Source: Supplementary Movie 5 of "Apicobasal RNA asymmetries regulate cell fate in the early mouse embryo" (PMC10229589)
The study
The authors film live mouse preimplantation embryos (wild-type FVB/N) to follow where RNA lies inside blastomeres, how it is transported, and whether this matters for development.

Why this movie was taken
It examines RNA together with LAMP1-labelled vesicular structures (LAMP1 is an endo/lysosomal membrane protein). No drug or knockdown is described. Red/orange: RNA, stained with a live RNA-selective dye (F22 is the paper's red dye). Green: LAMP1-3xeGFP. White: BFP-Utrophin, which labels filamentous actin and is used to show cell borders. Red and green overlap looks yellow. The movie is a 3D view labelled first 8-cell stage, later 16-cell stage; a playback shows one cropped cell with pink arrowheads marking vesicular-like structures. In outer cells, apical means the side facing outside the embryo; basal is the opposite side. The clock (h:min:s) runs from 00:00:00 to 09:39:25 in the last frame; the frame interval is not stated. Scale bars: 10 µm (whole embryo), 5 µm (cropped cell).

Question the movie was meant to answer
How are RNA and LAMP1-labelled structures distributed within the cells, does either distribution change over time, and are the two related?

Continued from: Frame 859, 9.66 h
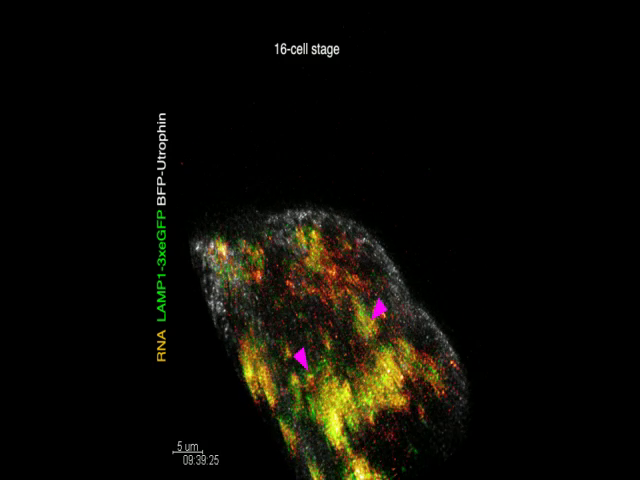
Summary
Blastomeres share out RNA and LAMP1-bearing late endosomes/lysosomes at division, then reorganise both as the embryo compacts. At 0:00, the 8-cell embryo holds many small mixed patches scattered through its cytoplasm. Divisions run from about 9 to 35 minutes, with at least three cells furrowing close together. The daughters flatten together by 1 h 45 min, probably through adhesion and cortical tension, and the outline has nearly plateaued by about 2 h.

Meanwhile patches gather into fewer, coarser clusters, roughly half as many by 5 h, probably by microtubule transport, tethering or fusion, none of which is labelled. In the cropped upper outer cell, an arrowed cluster forms about 3 µm beneath the apical cortex by 1 h 19 min and leaves the subcortical zone between about 2 h 11 min and 2 h 47 min. From 4 h 15 min to 9 h 39 min its left front retreats a further 16 µm or so, while the cortex sinks about 4 µm, so flattening alone cannot explain the move. From about 7 h 20 min, RNA with little LAMP1 spreads apically. At 9 h 39 min the largest mixed clusters lie basally.

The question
The movie answers partly. RNA and LAMP1 overlap extensively: their signals correlate at about 0.85-0.9 across the embryo, against 0.3-0.5 when one channel is displaced a few micrometres. Small RNA spots and LAMP1-rich areas show that pairing is incomplete. Both distributions change, from scattered at 0:00 to coarse clusters at 5 h 42 min, with a basal bias in some outer cells. The cropped cell shows this best: the 1 h 19 min cluster lies near the apical cortex, and the largest clusters are deep at 9 h 39 min, when apical RNA remains. Their joint relocation supports a relationship, but superposition, dye trapping in acidic organelles and possible rotation limit it. Without perturbation, the movie cannot show that LAMP1 organelles carry RNA.

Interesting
First, apical RNA with little LAMP1 appears after about 7 h 20 min, amid a few mixed patches, and rises more than threefold while RNA in the deep mass falls slightly. It could be RNA released from the organelles or a separate apical pool. I am fairly sure of the signal but unsure of its source: dye accumulation is possible, though a uniform rise in staining is unlikely. Poly(A) FISH with LAMP1 immunostaining, plus an RNase control, would test this.

Second, the large LAMP1-rimmed vesicle loses its round form after about 2.5 h. While round, it carries only a half to two-thirds of the RNA-to-LAMP1 signal of the surrounding patches, with the weak RNA signal following its rim. LAMP1 organelles may differ in RNA binding, or dye may not enter all of them equally. Confidence is moderate, from one vesicle. Rab7 and pH reporters with RNA FISH would help.

Third, compact RNA-bright bodies are present at 0:00, and similar ones persist for hours after division. They could be midbody remnants storing RNA, but the brightest also shine in the Utrophin channel, as does a similar fragment outside the embryo, so broadly fluorescent debris or dye aggregates are as likely; confidence is low. Imaging unstained embryos and labelling MKLP1 and tubulin would test this.

